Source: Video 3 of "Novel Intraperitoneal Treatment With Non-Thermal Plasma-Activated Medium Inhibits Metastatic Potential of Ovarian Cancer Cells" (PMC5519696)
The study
The authors expose serum-free RPMI-1640 medium to non-thermal argon plasma to make plasma-activated medium (PAM), dilute it, and test its effects on the human ovarian cancer line ES2 in culture and in mice.

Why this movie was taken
It belongs to a set of six videos made with an IncuCyte real-time imaging system to follow ES2 cell migration and invasion. Videos 4 to 6 are listed as a separate group; from this and the open wound in the frames, Video 3 is probably from the migration (scratch-wound) set, but this is inferred. The available text does not say whether this video is the untreated control or which PAM dilution it shows. It is a single panel of unlabelled cells, apparently in phase contrast. The blue overlay is not explained; it has the same outline in the first and last frames and probably marks the initial wound area. Printed clock 0:00 to 12:00 (h:min), 14 frames, probably about 1 h apart. Field 1.18 x 1.18 mm; scale bar 200 µm.

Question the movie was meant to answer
How do ES2 cells at and within a scratch wound behave over time in this condition?

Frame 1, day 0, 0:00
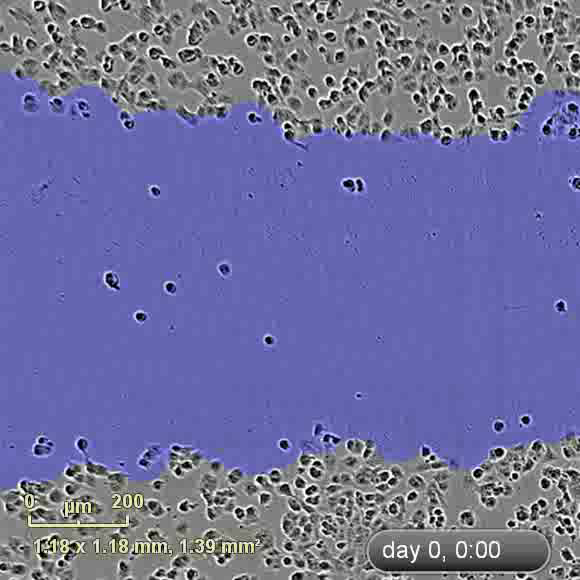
The system is a sheet of ES2 ovarian cancer cells, freshly wounded to give the cells on both sides open substrate to move into. In this kind of assay, cells at the margin normally adhere, flatten and polarise toward the gap: Rac- and Arp2/3-driven actin pushes out lamellipodia, integrins grip the substrate, and myosin II pulls the rear forward. ES2 cells tend to be mesenchymal and loosely attached to each other, so they would probably advance as a ragged front of individuals rather than a cohesive sheet. The experiment asks whether that machinery still works in this condition. Plasma-activated medium carries long-lived oxidants, chiefly hydrogen peroxide and nitrite, which could weaken adhesion and motility or kill cells, but the treatment here is unknown.

At time zero the wound is open, about 700 µm across on average (roughly 630–840 µm). The sheet behind it is crowded but discontinuous, mixing flat, spread cells with many rounded, phase-bright-rimmed ones, so much of the population is weakly spread. The two companion migration movies (Videos 1 and 2) start with flatter, more continuous sheets, so this rounding is not simply how wounded ES2 cells always look. A few margin cells extend a thin process into the gap, but no broad lamellipodia are evident. The dozen or so isolated round cells in the wound are probably scratch leftovers, not migrants. Rounding could reflect scraping, recent medium change, mitosis or oxidative stress; one frame cannot separate these.

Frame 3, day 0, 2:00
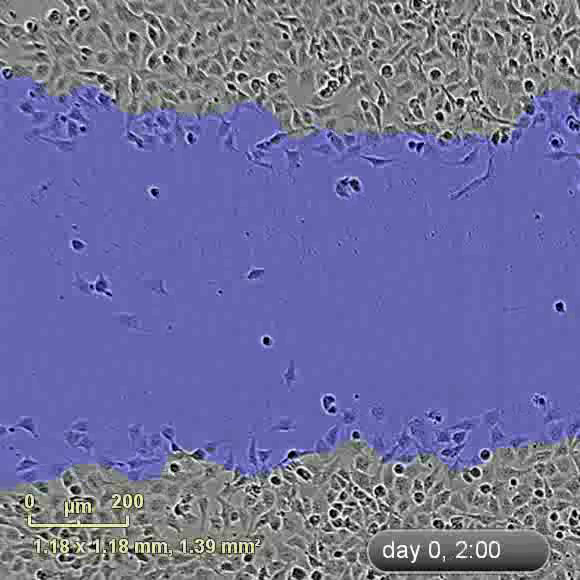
The ES2 cells recover from rounding and begin to migrate. Within the first hour most of the sheet re-spreads, closing many gaps as round, bright-rimmed cells flatten into polygons and spindles; the density of round cells in the upper sheet falls by about half. Several stranded cells in the wound flatten over the same hour, so they are living leftovers rather than debris. This probably reflects integrins re-engaging the substrate while actin polymerisation drives the edge outward. Such quick reversal fits handling stress (scraping, washing or cooling) and argues against severe, immediate oxidative injury. A milder effect of treatment stays open, because the companion wells were flatter at the start and their cells already cover about 48% and 30% of the gap at 2:00, against 19% here.

By 2:00 polarised cells with pointed processes lie beyond both original margins, the leading ones roughly 50–100 µm in. Part of that is spreading rather than translocation. They advance loosely, many separated from their neighbours, as expected of mesenchymal cells. A few wound cells stay round and fixed in place, perhaps damaged. One round cell appears mid-wound between 1:00 and 2:00, probably settled from suspension, so not every cell in the gap crawled there.

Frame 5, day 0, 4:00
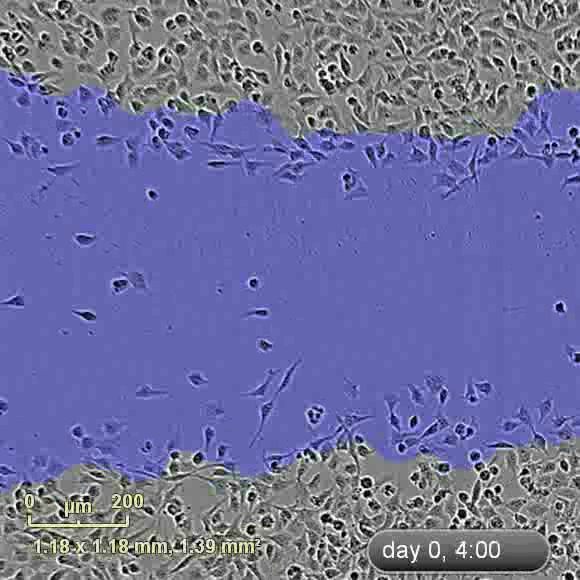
The ES2 cells now translocate rather than merely spread, so their motility works in this condition. Both fronts advance unevenly: outlying cells reach roughly 70–110 µm past the upper original edge and 100–180 µm past the lower, although some may be former stranded cells. Many become narrow spindles or tapered triangles, probably with actin protruding at one end and myosin II retracting the other. Several lie parallel to the edge, and a stranded cell drifts along the wound at about 40 µm/h, suggesting individual wandering biased by open space more than collective, directed advance.

Rounding returns in the sheet behind. After falling to about 200 per mm² at 1:00–2:00, round cells in the upper sheet rise to about 300 or more at 3:00–4:00, and small bare patches reopen. Cells probably separate faster than spreading or division fills the space; mitosis or a mild loss of adhesion could contribute. A rounded cluster near the upper front stays compact until 3:00, then begins flattening by 4:00, so rounding by itself is not evidence of death. The opposite happens mid-wound: a cell that spread at 1:00 and was a flat triangle at 3:00 has contracted into a small round body, whether for mitosis or from losing its grip.

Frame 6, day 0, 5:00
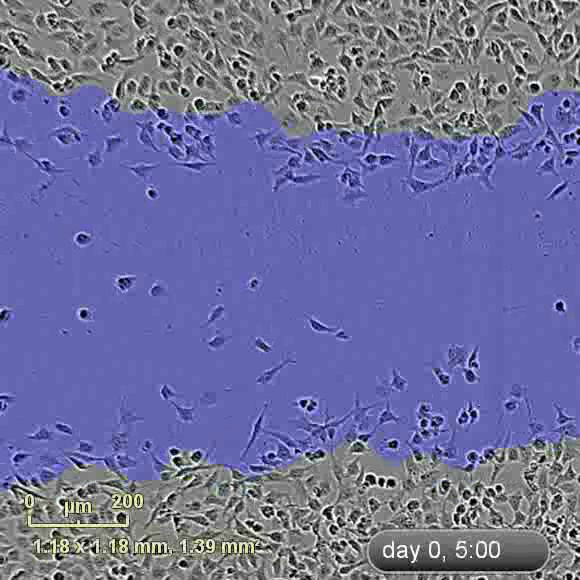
The ES2 cells keep migrating as individuals, but advance is uneven because some protrude while others round up. A loose group ahead of the lower sheet appears to move about 60–70 µm deeper into the gap, while the outermost cells of the upper front gain little ground. New spindles lie mid-wound, but whether they came from the front or are relocated stranded cells is ambiguous at hourly sampling. A stranded pair separates, its flatter member moving about 40 µm away, consistent with weak cell–cell adhesion and perhaps contact repulsion.

Rounding is now marked among the isolated cells mid-wound. Two tapered stranded cells contract to near-round almost in place, the triangle that rounded by 4:00 stays a small round body, and the separated flat cell is already more compact. A cluster of about five compact, bright-rimmed cells also occupies part of the lower front where several were elongated. Cells probably let go of protrusions faster than they rebuild them; mitosis could explain single cells, but several isolated cells rounding within about an hour makes a loss of adhesion, possibly oxidative, worth considering. Cells that were round from the start differ: two have not moved, supporting damage, while a third, round until 3:00, is now elongated and so was only slow to attach.

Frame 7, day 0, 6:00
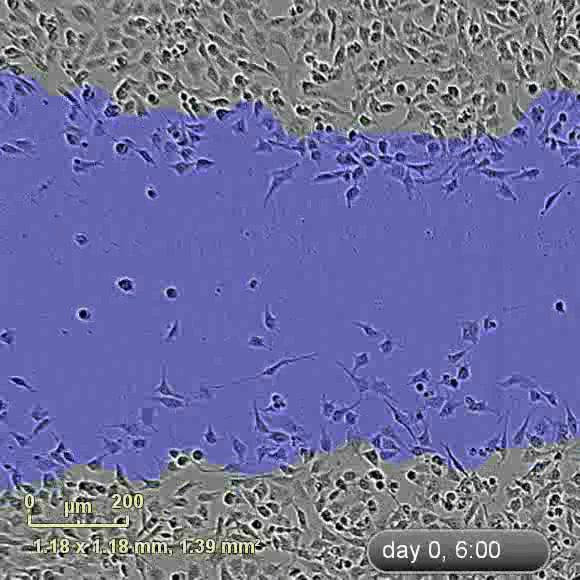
The ES2 cells at the fronts rebuild their protrusions and resume dispersal, while isolated cells mid-wound go on rounding. The compact cluster at the lower front is gone, and its site now holds looser, elongated cells; a nearby round doublet also appears to give way to a flatter cell with processes. There, rounding was temporary, as expected if myosin II tension and integrin-backed actin protrusion alternate.

The lower outriders remain ahead: a flat cell and its neighbour appear to gain about 50–80 µm, reaching roughly 250 µm beyond the original edge. The upper front gains little overall, though one cell reorients into a spindle pointing inward. A mid-wound spindle, if the same cell, nearly doubles in length to about 170 µm with little displacement, suggesting that its ends are pulling apart without rear release.

Mid-wound, one flat stranded cell rounds up and another loses its process. With three that had already rounded, five isolated cells now stand round, and each had been spread or tapered at some time between 1:00 and 4:00. Their rounding is therefore a second, later event, not a failure to recover from the scratch. Delayed loss of adhesion is a plausible cause; other cancer cells in plasma-activated medium become damaged and detach within a day (PMC4991427), but this well's treatment is unknown. By contrast, a cell round until 3:00 is now flat with processes.

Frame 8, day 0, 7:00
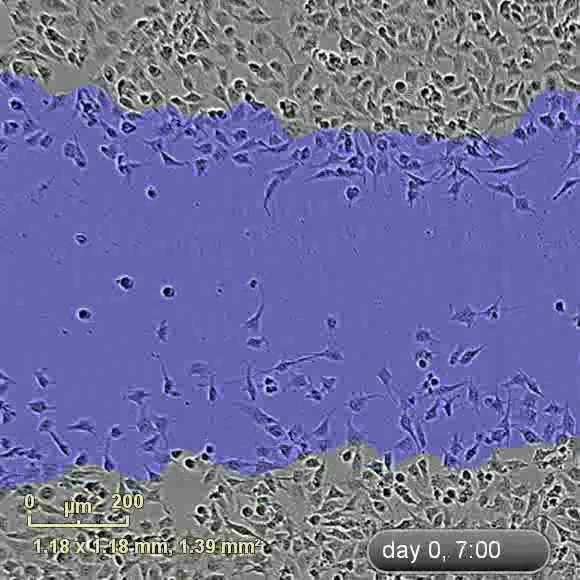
The ES2 cells keep alternating between stretching and contracting, and the population disperses further without forming a closed front. The lower outriders gain about 20–30 µm, reaching roughly 300 µm beyond the original edge. There the rounder member of a pair puts out several processes and touches its flat neighbour. The upper front makes similarly small gains: one inward-pointing spindle extends about 20 µm, but a tapered leading cell rounds almost in place, perhaps for mitosis or after losing adhesion.

The long mid-wound spindle now has a fan-like end on one side and a shorter tail on the other, while its body barely moves. If this is one cell, a lamellipodium has formed and the rear is starting to release, updating the last note; the fan could instead be a second cell in contact. A nearby stranded cell stretches a thin process toward an immobile round cell. That target was spread until 3:00 and has been round for at least three hours, now as a small, shrunken body, so mitosis is unlikely and damage more probable. The other four cells that rounded mid-wound at 4:00–6:00 also stay round and almost fixed, so their loss of spreading is lasting longer than the brief contractions seen at the fronts.

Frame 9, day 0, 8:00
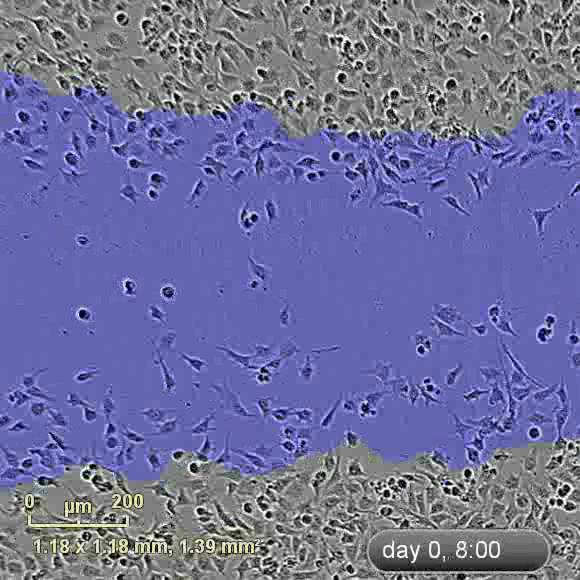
The ES2 cells now turn stretching into displacement, most clearly at the upper front, which had lagged. A stranded cell that had stretched a process toward an immobile round cell appears to have moved its body roughly 100 µm to lie beside it, as expected when front adhesions hold and myosin II frees the rear. At the upper front, a long spindle gives way to a separate oval cell and a compact, rounded group beyond the margin, and neighbouring leaders gain about 30–50 µm.

The lower outriders barely deepen. The touching pair separates: the flat member shifts about 40 µm away while its partner's site holds rounded bodies beside a tapered cell. This fits contact repulsion, perhaps with a division. The long mid-wound "spindle" has become two separate cells, so it was probably two cells in contact. A mid-wound cell, round since about 6:00, turns two-lobed, perhaps dividing or blebbing, while the others that rounded at 4:00–6:00 stay in place. One dark cell that had been round and fixed since 0:00 has left its place beyond the lower outriders; round bodies now lie about 30–65 µm away, so it may have come loose.

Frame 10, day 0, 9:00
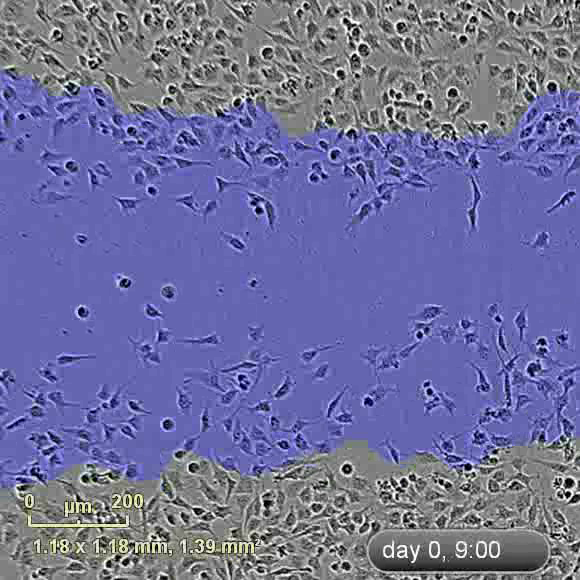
The ES2 cells remain motile, but their paths wander and meetings between cells do not build a sheet. The stranded cell that had reached an immobile round cell now appears about 65–70 µm away, back toward the upper front, while the round cell stays put. This weakens any idea that it was heading for a partner. Contact repulsion or a random change of polarity could explain it, probably by shifting Rac-driven protrusion to another side.

The upper front keeps advancing unevenly: its isolated triangular leader shifts about 40 µm deeper while its long processes shorten, consistent with rear release. Nearby, the compact group elongates and meets a spindle, and one of two rounded neighbours seems to have spread or left. The lower outriders mostly rearrange sideways.

The two-lobed round cell has not yielded two separated daughters, which favours blebbing over division. Another fixed round cell turns paler and grainy, perhaps through membrane damage, although a focus change or early spreading is possible.

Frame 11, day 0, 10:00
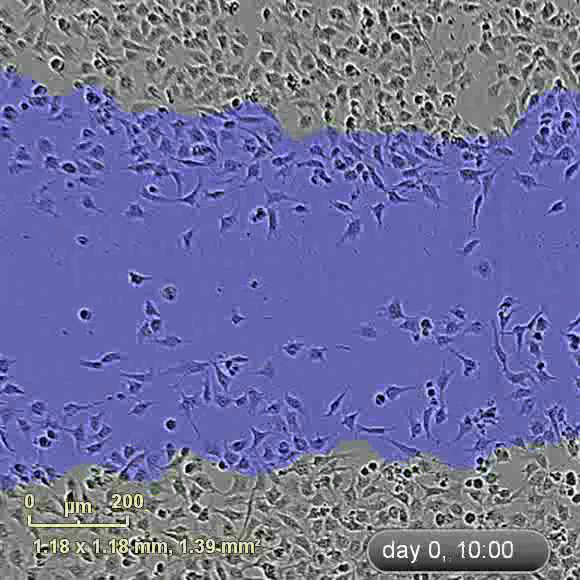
The ES2 cells keep dispersing singly, and one rounded cell in the wound regains motility. The two-lobed cell, round since about 6:00, now sends out a thin process and has shifted about 25 µm, so it is alive and re-attaching. The earlier blebbing was therefore probably the contractile, pre-spreading kind rather than a sign of death, with actin protrusion now replacing it. Its grainy neighbour stays pale and fixed, which makes a passing focus change less likely, and the other immobile round cells remain unspread.

The upper front deepens most where a long spindle stood: a small separate cell now lies about 50 µm ahead, suggesting that the spindle was two linked cells. A thin, flat cell appears deeper still, only about 85 µm from the nearest lower outrider. It could be the triangular leader, which has left its place, but that cell would have had to cover about 130 µm in the hour, and hourly sampling cannot settle it. Elsewhere an oval leader apparently retreats about 45 µm and lower outriders move sideways, so the gap narrows locally through wandering, not coordinated advance.

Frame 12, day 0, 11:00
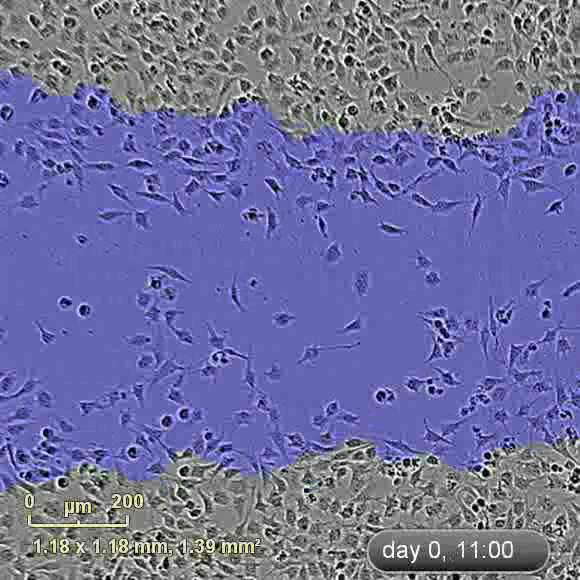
The ES2 cells from both sides now nearly meet in mid-wound, still as separate individuals. Where open substrate remained at 10:00, flat cells with short processes lie in a loose chain about 85 µm apart. They probably came from both fronts, but hourly sampling cannot assign each one. The two upper leaders have left their places, and a similar pair lies about 100 µm away, mostly sideways; if they are the same cells, they are wandering quickly. A long spindle and an oval cell of the same front barely move, so speed varies from cell to cell.

Division probably also contributes. A rounded cell near the lower front becomes a tight two-lobed doublet, and another is replaced by two round cells about 40 µm apart, consistent with mitosis. A round body also appears beside a long-fixed one; division or settling could explain it.

The re-attached cell appears to move toward its grainy neighbour, which remains fixed. Other immobile cells stay unspread.

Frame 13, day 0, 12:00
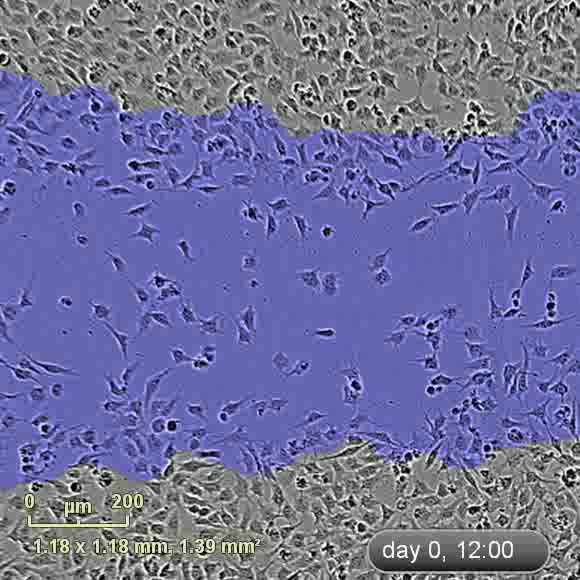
The ES2 cells now mingle across part of mid-wound, still without building a sheet. On one side, separate tapered cells from the upper front appear roughly 90–100 µm deeper, some within about 80 µm of the lower outriders. Elsewhere, two flat mid-wound cells come to lie side by side, and a neighbouring pair apparently shifts another 80–100 µm along the wound together, in the same direction as the hour before, if these are the same cells. Contact therefore does not always drive them apart, so repulsion is at most part of their dispersal.

Rounding still reverses: the cell that had been round since 5:00 has left its site, and a spread cell with processes lies about 35 µm away, so it was probably alive, while the newer round body beside it stays. The grainy round cell is replaced by an angular body touching the re-attached one, so it may be spreading or may be overlain by a migrant. One of the two suspected daughters looks flatter, as expected after mitosis. The other doublet has left its place, its fate unclear.

After 12 h, a few cells remain immobile, two of them shrunken since rounding at 4:00–5:00, but most survive and move. The wound is populated, not closed: cells cover about 54% of the original gap, against about 96% and 64% in the two companion movies. This well is therefore the slowest of the three, but unlabelled single wells cannot show that PAM slowed it.

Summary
ES2 cells populate a scratch wound mainly by migrating individually, without closing it as a sheet. At 0:00 many cells are rounded. Most re-spread by 1:00–2:00, so the stress is reversible; handling may explain it, but companion wells start flatter. Integrins probably re-engage the substrate as they spread. From 2:00–4:00 polarised cells enter the gap, presumably by actin-driven protrusion followed by myosin II-driven rear retraction, while rounding rises again in the sheet. At 4:00–6:00 five isolated mid-wound cells that had spread or tapered round up again and stay nearly fixed; one re-attaches at 10:00 and another probably by 12:00, while two shrink and stay put. Elsewhere cells alternate between stretching and contracting, and their paths wander, so the advance is uneven. The lower outriders lie roughly 300 µm past their edge by 7:00, while the upper front stays shallower but denser until about 8:00. Cells often separate after meeting, consistent with weak cell–cell adhesion, but some stay paired. Doublets at 11:00 suggest that division adds a few cells. By 11:00–12:00 individuals occupy mid-wound and the two populations nearly meet or mingle in places. Cells left in the gap by the scratch also contribute, so not all mid-wound cells came from the margins.

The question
Partly answered. In this condition, ES2 cells re-spread, polarise and migrate into the wound from both margins, covering about half of it (54%) within 12 h without closing it. The 0:00 and 5:00 frames show recovery and early entry; 7:00 and 10:00 show dispersed, uneven advance; 12:00 shows cells across the gap with open substrate between them. The movie therefore rules out a complete block of motility or widespread early death here. The companion migration movies, with comparable starting gaps, fill faster: cells cover about 48%, 30% and 19% of the gap at 2:00, and 96%, 64% and 54% at 12:00, in Videos 1, 2 and 3. That order would fit a control and increasing PAM exposure, but this is a guess: the treatments are unlabelled and each is one well. Hourly sampling also makes individual paths, speeds and divisions uncertain, and stranded cells inflate apparent advance.

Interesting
1. The two margins behave differently: the lower outriders get far ahead by 7:00, while the upper front is denser near its edge and lags in depth. Local density, scratch damage or stranded cells could explain this. The difference is clear here, but its cause is unknown. Nuclear tracking every 5–10 min in replicate wounds, with the gap washed clean or made by a removable insert, would test it.

2. Five isolated mid-wound cells spread or taper, then round up at 4:00–6:00, hours after the scratch. Their fates differ: one turns two-lobed at 8:00 and extends a process by 10:00, one probably spreads by 12:00, two shrink and stay fixed, and one turns grainy. Delayed loss of adhesion, from oxidants or isolation, is plausible. I am confident of the late rounding and unsure why it happens. Viability and caspase dyes, with ROCK inhibition or catalase added, could separate contractility from oxidant injury.

3. Contacts end differently: some pairs separate (8:00–9:00), while others lie together or seem to travel together for two hours (10:00–12:00). This could mean variable contact repulsion or cadherin adhesion, or recently divided sisters. My confidence is low at hourly sampling. Lineage tracking with N-cadherin imaging and knockdown would test it.

